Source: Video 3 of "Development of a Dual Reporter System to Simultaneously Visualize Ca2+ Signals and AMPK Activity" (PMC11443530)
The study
The authors build a fluorescent reporter of the kinase AMPK, AMPK-SPARK, and test it in cultured cells under energy stress or calcium stimulation. It has two parts: an AMPK substrate peptide fused to EGFP and a six-part coiled coil, and a phospho-threonine-binding domain fused to a four-part coiled coil. By design, phosphorylated reporter gathers into bright green droplets, and phosphatases work in the opposite direction.

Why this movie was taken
To test calcium stimulation alone as a trigger. Adjacent HEK293 (HEK293D) cells transiently expressing AMPK-SPARK are perfused with 100 µM carbachol and 15 µM BHQ, which mobilise calcium from the endoplasmic reticulum. Start and end of treatment are not marked in the frames shown. Green is the EGFP reporter; calcium itself is not imaged. Single-panel confocal view, one frame every 5 s, clock 0 to 30 min. The bar is unlabelled; it is 10 µm in the matching figure.

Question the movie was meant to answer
Does the reporter's distribution change over the recording, when and where, and how do neighbouring cells compare?

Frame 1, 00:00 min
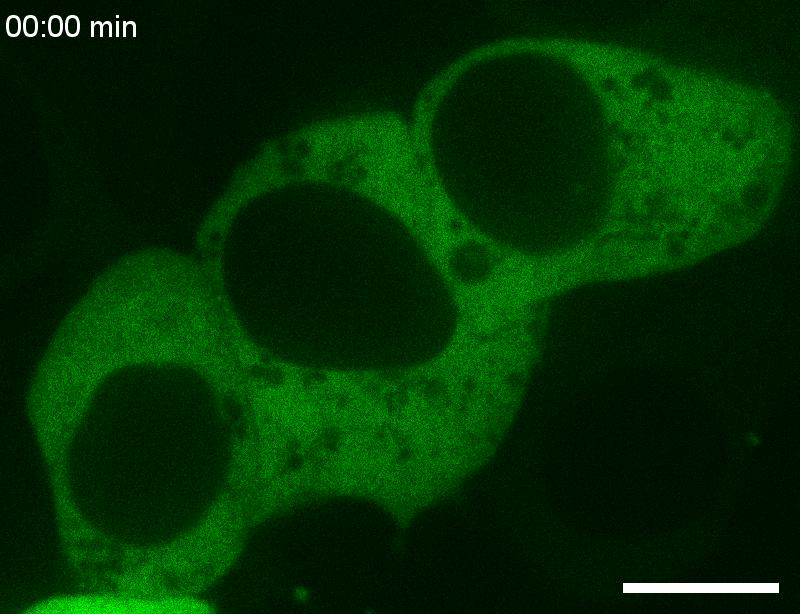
These HEK293 cells carry AMPK-SPARK, a readout of the balance between AMPK and the phosphatases that oppose it. When AMPK phosphorylates the substrate peptide on the EGFP-tagged six-part scaffold, the phospho-threonine-binding domain on the four-part scaffold can grip it. Because both partners are multivalent, they should crosslink into droplets, and dephosphorylation should dissolve them. The stimulus approaches AMPK through calcium: in other work, carbachol acts on Gq-coupled muscarinic receptors to make IP3, which opens ER calcium channels, while BHQ blocks the SERCA pumps that would refill the store. The raised cytosolic calcium can activate CaMKK2, which phosphorylates AMPK without requiring an energy deficit.

At the start, the reporter is dispersed through the cytosol of three adjoining cells with no distinct droplets, so any phosphorylated reporter is too scarce to condense visibly. That fits low AMPK activity or phosphatases keeping pace, though diffuse signal does not prove AMPK is off. The nuclei are nearly empty, probably because the assemblies are too large to enter or are exported, so this view mainly reports cytosolic activity. Small dark patches are probably organelles or vacuoles that exclude the protein. Expression varies, as expected after transient transfection: one cell at the edge is far brighter and some neighbours nearly dark. This matters because condensation also depends on reporter concentration.

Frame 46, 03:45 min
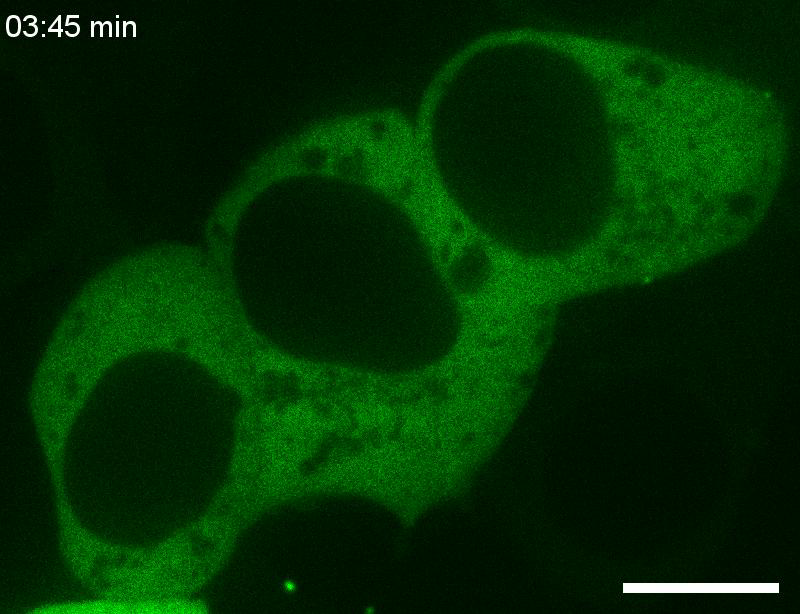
AMPK-SPARK is still dispersed throughout the cytosol of all three main cells, so over nearly four minutes phosphorylated reporter has not visibly built up enough to condense there. Treatment onset is unmarked, so the cells may still be unstimulated. Alternatively, calcium may already be up while CaMKK2, AMPK and reporter phosphorylation have yet to outrun the phosphatases.

The cell farthest from the very bright one now has a couple of tiny bright points at its margin. They could be early condensates, but so few, confined to the edge, could equally be surface debris or pre-existing aggregates. The bright speck by the dim neighbour was already faintly present at the start and sharpened within the first minute, probably by coming into focus, so it is not evidence of a response.

The reporter-excluding patches keep rearranging, and in the middle cell several now form an elongated cluster. This is probably ordinary organelle traffic in living cells, and says nothing direct about AMPK.

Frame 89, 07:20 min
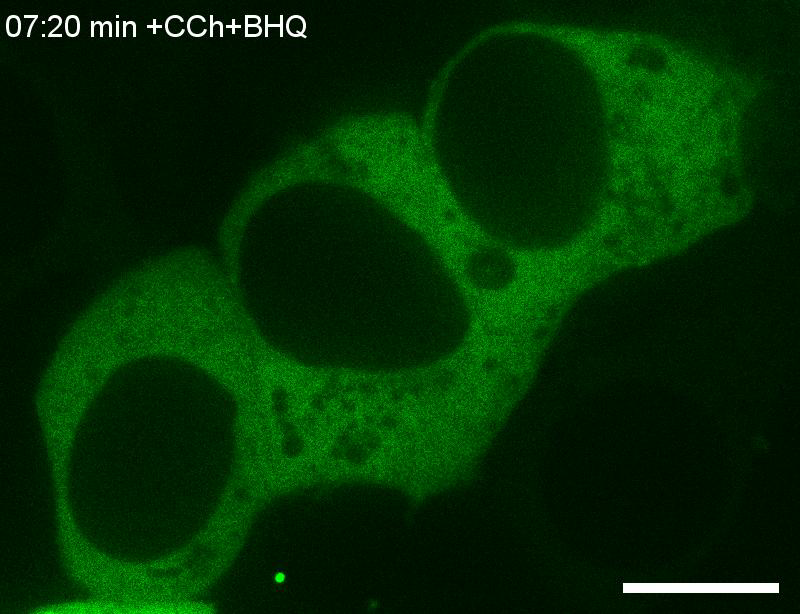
The on-screen label shows that carbachol and BHQ arrived between 06:45 and 07:20, so the dispersed reporter up to then is a true baseline; this settles my earlier doubt about whether the cells were already stimulated. In all three main cells, resting AMPK activity is too low, or phosphatases too effective, to condense AMPK-SPARK. At most about half a minute into treatment the cytosol is still smooth. Calcium may already be rising unseen, but CaMKK2, AMPK and reporter phosphorylation must follow before droplets can assemble.

The far cell's tiny marginal points have faded without multiplying, which weakens the idea that they were early condensates.

That cell's outer edge has pulled in by a few micrometres, turning from convex to concave, and the middle cell's free flank has drawn in too. Both began before the label appeared, so calcium mobilisation did not start them; spontaneous actomyosin-driven edge retraction is likely, though focus drift may contribute.

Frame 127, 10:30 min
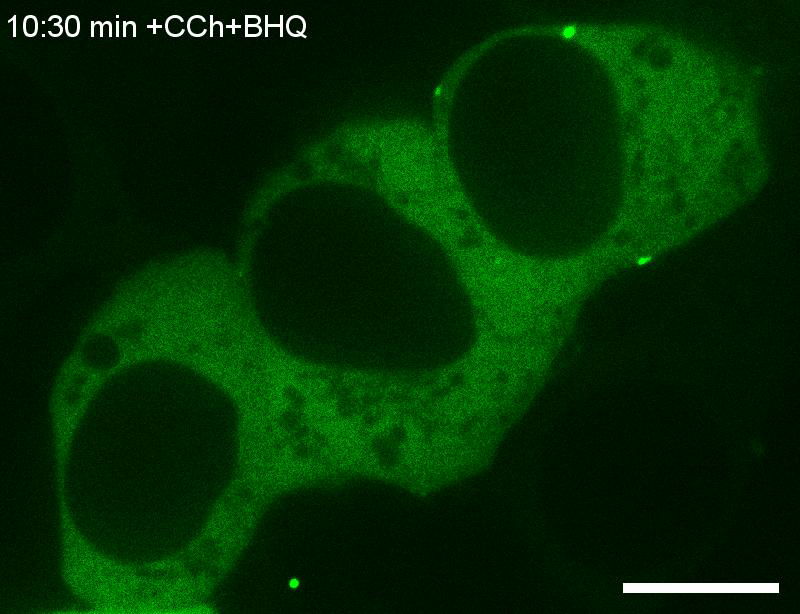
The far cell now appears to be condensing AMPK-SPARK, about three and a half minutes after carbachol and BHQ arrived, a plausible delay if calcium acts through CaMKK2, AMPK and then reporter phosphorylation. The strongest sign is that two bright puncta appear along the thin cytoplasm beside its nucleus between 10:00 and 10:30, where none were visible before. Such abrupt onset suits multivalent crosslinking passing a threshold, after which droplets grow quickly.

A point on its lower margin also brightens and lengthens after about 09:40. That point lies at the same spot on the margin as one of the tiny points seen before treatment, so the site is not new. It may be an older aggregate that now gathers phosphorylated reporter, or simply debris coming into focus.

Most reporter is still dispersed, so condensation is only beginning, and the near cell remains smooth. Neighbours may differ in calcium response, phosphatase activity or reporter level. A small focus shift could have revealed some puncta, so multiplication would strengthen the case.

The middle cell also pushed out a small protrusion near the far cell and withdrew it by 10:00, perhaps through calcium-sensitive actomyosin, though edges moved before treatment too.

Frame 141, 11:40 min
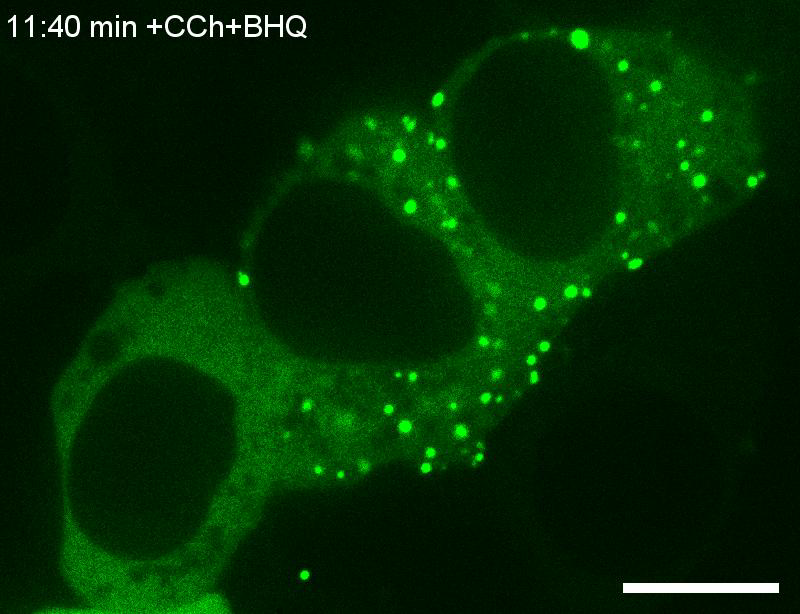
The far and middle cells have now condensed AMPK-SPARK, one after the other, while the near cell stays smooth. In the far cell, fine puncta emerge throughout the cytoplasm by 10:40 and are bright and numerous by 10:55. The middle cell holds only a few at 11:15, then fills with them by 11:30, roughly four minutes after carbachol and BHQ arrived. The dispersed signal dims in both cells as puncta brighten, so existing reporter is being drawn into droplets. This settles my doubt about a focus shift.

Each cell switches within tens of seconds after minutes of apparent quiet, as expected when phosphorylated reporter crosses a condensation threshold. The response respects cell borders, so the delay probably reflects each cell's own calcium, CaMKK2–AMPK and phosphatase balance or reporter level. The far-to-middle order could also suggest a spreading signal, but two cells cannot show that. Some far-cell puncta become fewer and larger, perhaps by fusion, though droplets also drift through focus.

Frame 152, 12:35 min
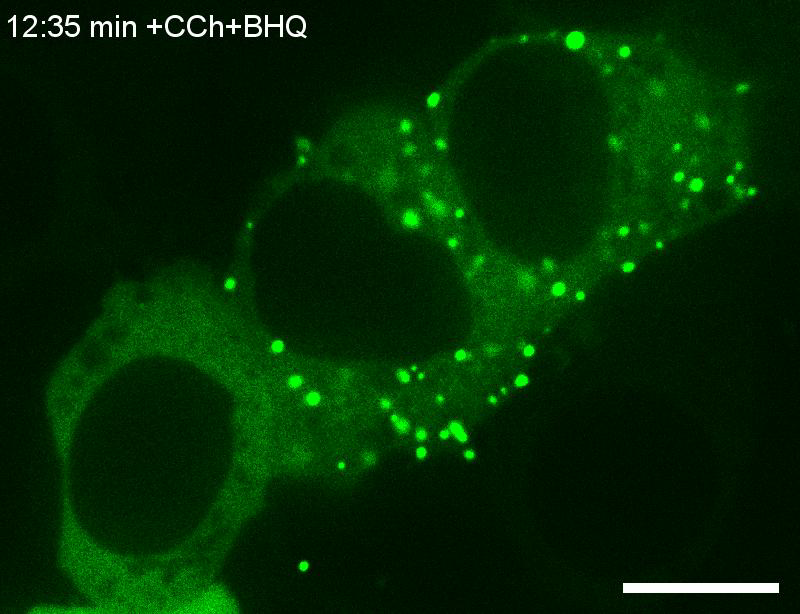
The far and middle cells have moved from forming AMPK-SPARK droplets to holding and coarsening them. Most droplets persist to 12:35, about five and a half minutes after carbachol and BHQ arrived, so phosphorylation still outpaces or balances phosphatase activity enough to keep the crosslinks. In the cytoplasm between the far and middle nuclei, where droplets first arose together with the far cell's, two droplets touch at 12:10 and appear as one larger, rounded body by 12:15. This fits liquid-like fusion and strengthens my earlier suspicion. Near the middle cell's free lower margin, several droplets crowd together yet remain a lumpy, elongated cluster through 12:35, so contact does not always bring quick merging, or some overlap in depth. Others fade or sharpen as they drift through focus, so their number is a poor measure of AMPK activity.

The near cell still has no droplets, even beside the middle cell's droplet-rich border. Before treatment its dispersed signal was close to its neighbours', making simple scarcity less likely; a weaker calcium-CaMKK2-AMPK response or stronger phosphatases could explain the lag.

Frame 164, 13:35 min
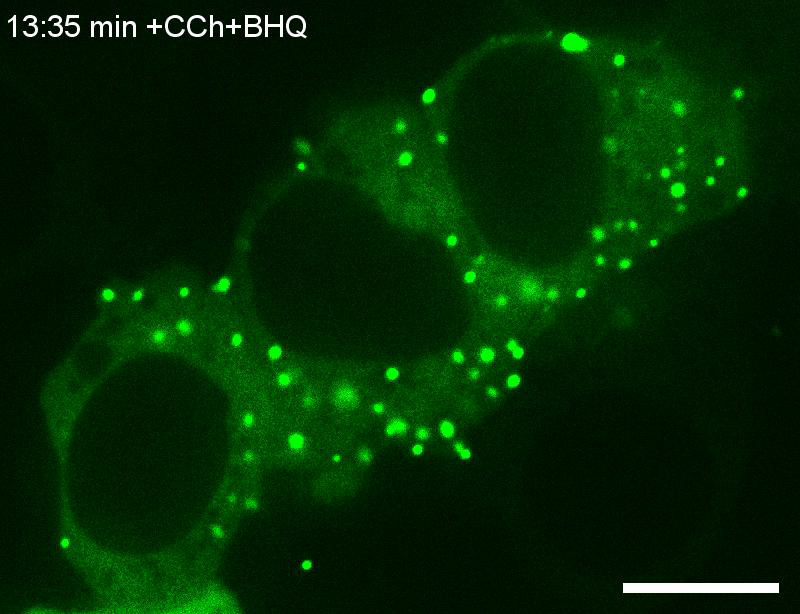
The near cell has now crossed its own condensation threshold, so it was delayed rather than unresponsive. Faint AMPK-SPARK specks appear at its outer margin by 12:45, about five and three-quarter minutes after treatment. Others arise on its opposite flank and lower edge around 13:05, and by 13:35 bright droplets dot its cytoplasm while its dispersed signal dims. Scattered nucleation suggests phosphorylated reporter rose throughout the cell, rather than entering from the middle cell's border.

Before treatment the three cells had similar dispersed signal, and the much brighter cell beside the near one still shows no droplets in its visible margin at 13:35. Reporter abundance alone therefore does not set the timing. Slower calcium-CaMKK2-AMPK signalling or stronger phosphatases probably do, although a larger substrate pool or fewer four-part partners could also cause delay. The far-middle-near order still permits a spreading signal, but the gaps are unequal and three cells could line up by chance.

In the middle cell, a trio of small droplets below the nucleus is replaced by one rounder body by 13:05, further evidence of coarsening.

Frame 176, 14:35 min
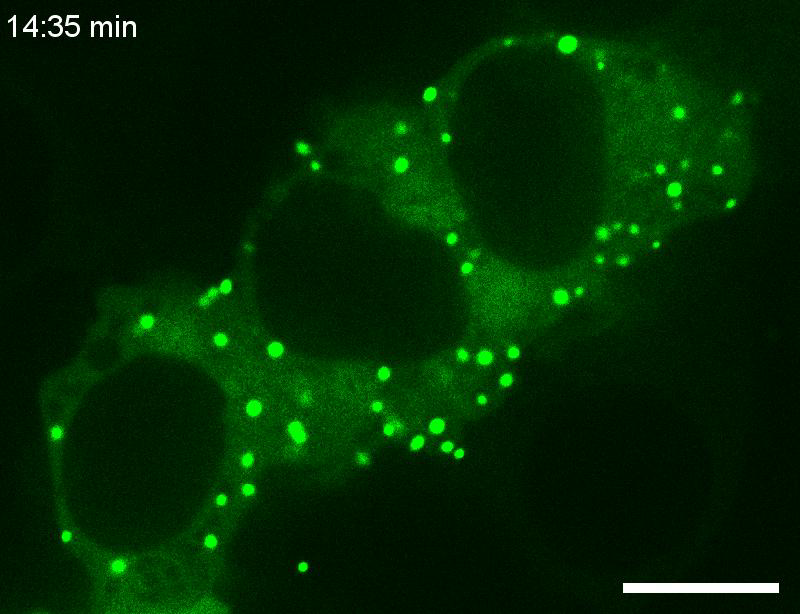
The carbachol and BHQ label disappears just after 14:00, so perfusion has probably returned to drug-free medium after about seven minutes. The three main cells nevertheless keep bright AMPK-SPARK droplets at 14:35. That is expected this early: calcium must fall, CaMKK2 and AMPK activity must decline, and phosphatases must then strip enough reporter to break the crosslinks. Calcium is not imaged, so any of these steps could be the slow one.

The near cell has finished catching up, with new droplets along its outer flank and lower margin by 13:55. Next to it, the very bright cell now begins to lose dispersed reporter: from about 13:45 its visible margin dims steadily, by roughly a third above background at 14:35, while its outline stays in place. It is probably condensing too, last of all, with its droplets outside the thin strip in view. If so, the cell with most reporter was the slowest, perhaps because a larger substrate pool takes longer to phosphorylate.

Coarsening continues through liquid-like fusion. Beside the middle cell's nucleus, next to the near cell, two separate droplets at 13:55 form one elongated body by 14:05 and a rounder, larger one by 14:15. Fewer, larger droplets therefore need not mean declining AMPK activity.

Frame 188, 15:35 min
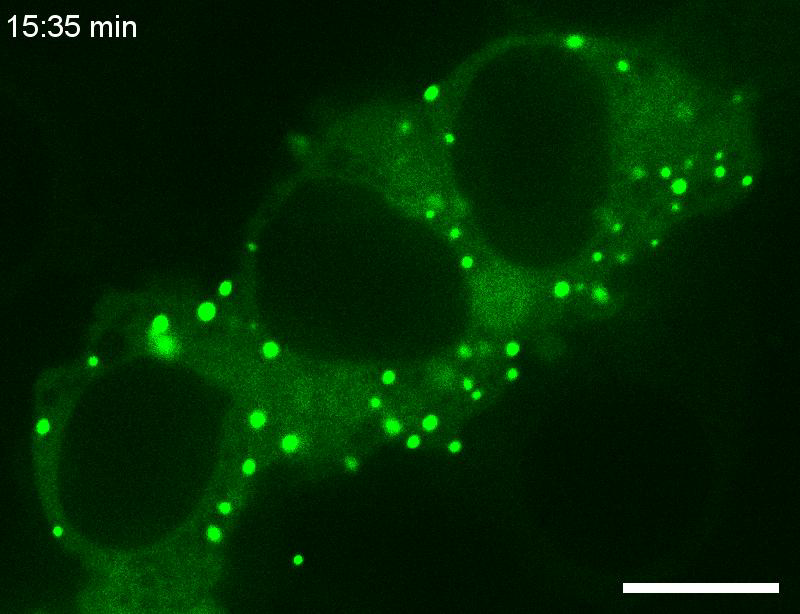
The three main cells still hold AMPK-SPARK in droplets about a minute and a half after the drug label disappeared, and their dispersed cytosolic signal has not recovered. Enough reporter evidently stays phosphorylated to keep the crosslinks. AMPK may still be active, or phosphatases may be slow, perhaps because phosphosites bound by their partner domain are shielded.

The very bright cell completes its drop in dispersed signal by about 15:05, having lost some 40% above background, and its visible margin now looks much like the near cell. Reporter there has probably moved into droplets that mostly lie outside the field.

Coarsening continues meanwhile. In the middle cell's cytoplasm facing the near cell, a doublet becomes one round droplet by 14:55. At its lower margin, two small neighbours touch at 14:55 and are replaced by one body by 15:05. Rounding within tens of seconds again suggests liquid-like droplets.

Above the near cell's nucleus, droplets cluster, separate and cluster again around a blurred mass by 15:35, so this grouping is probably transient crowding at different depths. In the far cell, some small droplets beside the nucleus have faded, but others appear or sharpen nearby, so focus drift is likelier than the start of dissolution.

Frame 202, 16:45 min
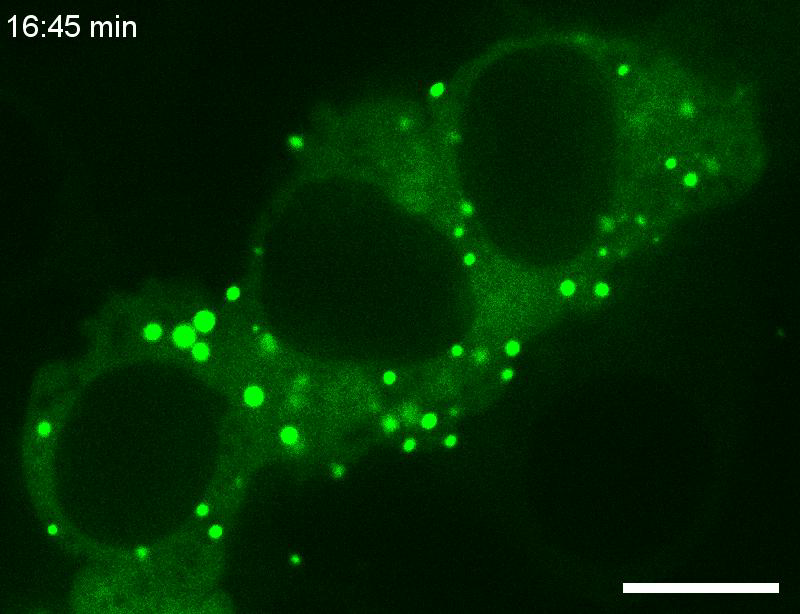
All three cells still hold most AMPK-SPARK in droplets nearly three minutes after the drug label disappeared, so enough reporter remains phosphorylated to keep them crosslinked. The far cell may be starting to lose its smaller droplets: of the group in its outer cytoplasm, only two remain crisp by 16:45, and the one at its crest has faded. This cell condensed first, so earlier dissolution is plausible as phosphatases gain ground. Yet its dispersed signal has not clearly risen, and some remaining droplets are blurred, so droplets moving out of focus or merging could explain the loss equally well.

Coarsening continues beside the border between the middle and near cells, where a doublet at 16:35 is replaced by one round droplet by 16:45. Above the near cell's nucleus, the blurred mass resolves into separate round droplets by 16:20, supporting crowding at different depths. A droplet that appears nearby at 16:10 then joins them, and four sit close together by 16:45 without merging, so proximity alone does not ensure rapid fusion.

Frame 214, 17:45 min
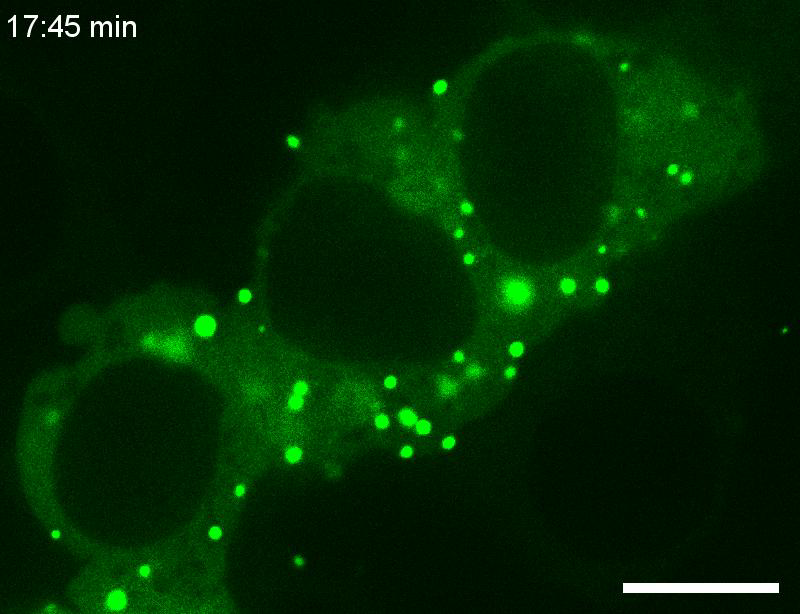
All three cells still keep AMPK-SPARK condensed almost four minutes after the drug label disappeared, so phosphatases have not yet removed enough phosphate to break the crosslinks. Dispersed signal has not clearly recovered, and the far cell's two outer droplets persist. Another beside its nucleus fades around 17:15 and returns, so movement through focus is now likelier than my suggested early dissolution. A large droplet sharpening between the far and middle nuclei, and another appearing full-sized below the near cell's nucleus by 17:45, probably also came from other depths.

Fusion continues: two of the four crowded droplets above the near cell's nucleus become one larger body by 16:55, so that cluster was slow to merge rather than unable to. A doublet in the thin cytoplasm beside that nucleus becomes one by 17:35.

The near cell also pushes out a rounded bulge by 17:05. It contains dispersed reporter without visible droplets and is probably a bleb, where pressure lifts membrane off the actomyosin cortex; a link to treatment is uncertain.

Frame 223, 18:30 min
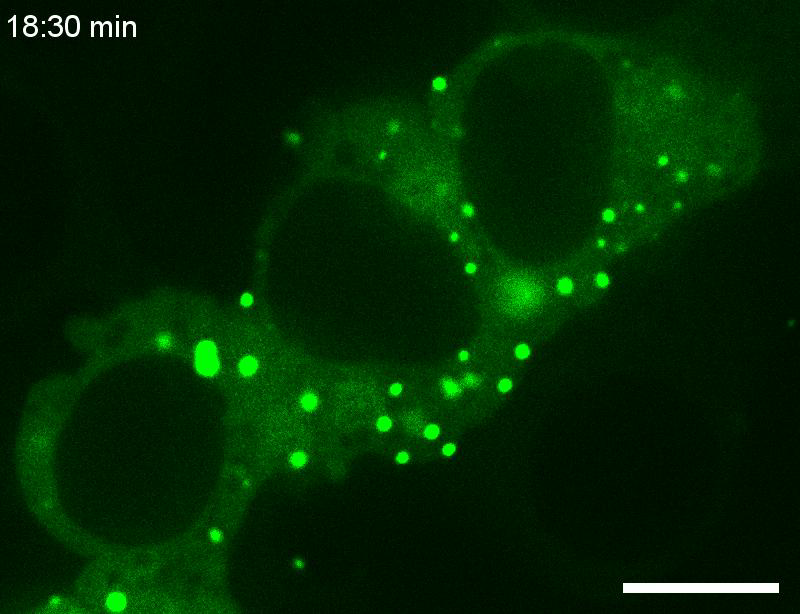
All three cells still keep AMPK-SPARK condensed about four and a half minutes after the drug label disappeared, so enough reporter remains phosphorylated to maintain the crosslinks, and the droplets keep merging. In the middle cell's cytoplasm facing the near cell, a doublet becomes elongated by 17:50 and one compact droplet by 18:00. Above the near cell's nucleus, part of the blurred mass drifts toward the large droplet and sharpens against it at 18:15. The two form a dumbbell at 18:20 and a short capsule by 18:30. Larger liquid droplets should take longer to round up, as surface tension must move more material.

The large droplet between the far and middle nuclei spreads into a blur, probably leaving focus rather than dissolving. Several small droplets at the near cell's margins fade, which could be early dissolution or drift, but droplets sharpen in the far cell and dispersed signal has not clearly recovered. The near cell's bulge shrinks and becomes irregular by 18:30, supporting a retracting bleb.

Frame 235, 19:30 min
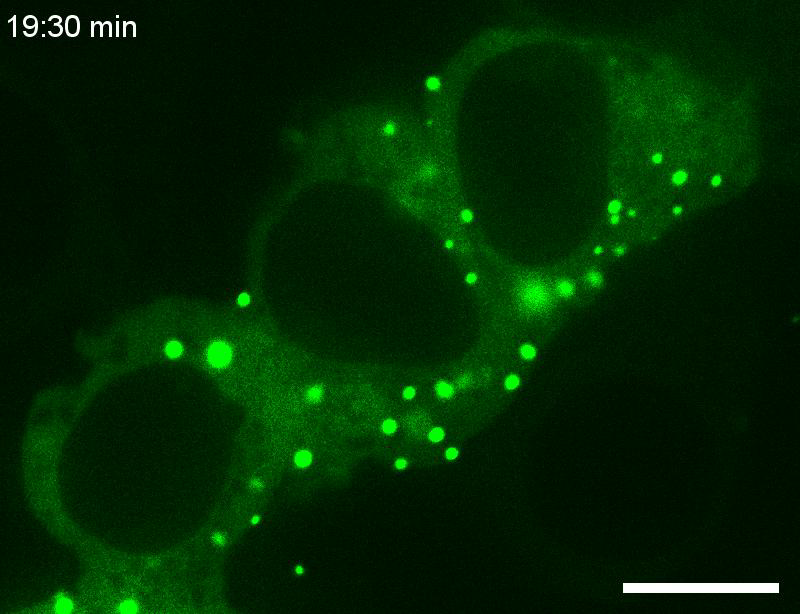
All three cells still hold AMPK-SPARK in droplets about five and a half minutes after the drug label disappeared, with no clear recovery of dispersed reporter, so phosphatases have not yet broken enough crosslinks to dissolve them.

Above the near cell's nucleus, the capsule becomes a compact oval by 18:40 and a nearly round droplet by 18:50, completing a liquid-like fusion. Its neighbour moves away toward the middle cell's cytoplasm, and at 19:00 sits beside another droplet. By 19:10 a single, brighter body remains, probably another fusion, though one could have left focus. If they did fuse, both lay in the same cell, so my assignment of droplets near this border is uncertain.

A close pair in the near cell's thin cytoplasm instead separates by 19:10, so contact in projection need not mean fusion. That pair blurs at 19:20 and partly resharpens, while the large droplet between the far and middle nuclei brightens briefly at 18:40, both favouring movement through focus over dissolution.

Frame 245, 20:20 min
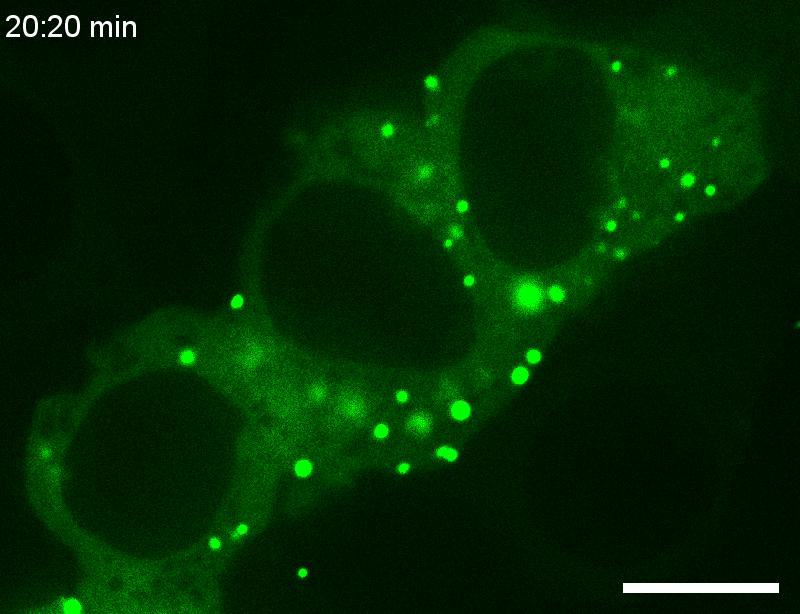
All three cells still hold AMPK-SPARK in droplets a little over six minutes after the drug label disappeared, and dispersed reporter has not clearly recovered. Phosphatases therefore have yet to break enough crosslinks for general dissolution.

The most striking loss is the large, recently fused droplet above the near cell's nucleus, which blurs at 19:40 and is only a haze by 19:55. Its smaller neighbour stays compact and a faint blur remains at 20:20, so movement out of focus is likelier than dissolution, which should tend to claim smaller droplets first. Conversely, two small droplets sharpen along the far cell's crest by 20:05, and a large one replaces a blur in the middle cell between 20:05 and 20:20, probably from another depth.

At the middle cell's lower margin, two droplets converge and touch by 20:10, yet remain a lumpy doublet at 20:20. Another pair on its outer flank draws close but stays distinct. Both may be slow to fuse, or simply overlap in depth.

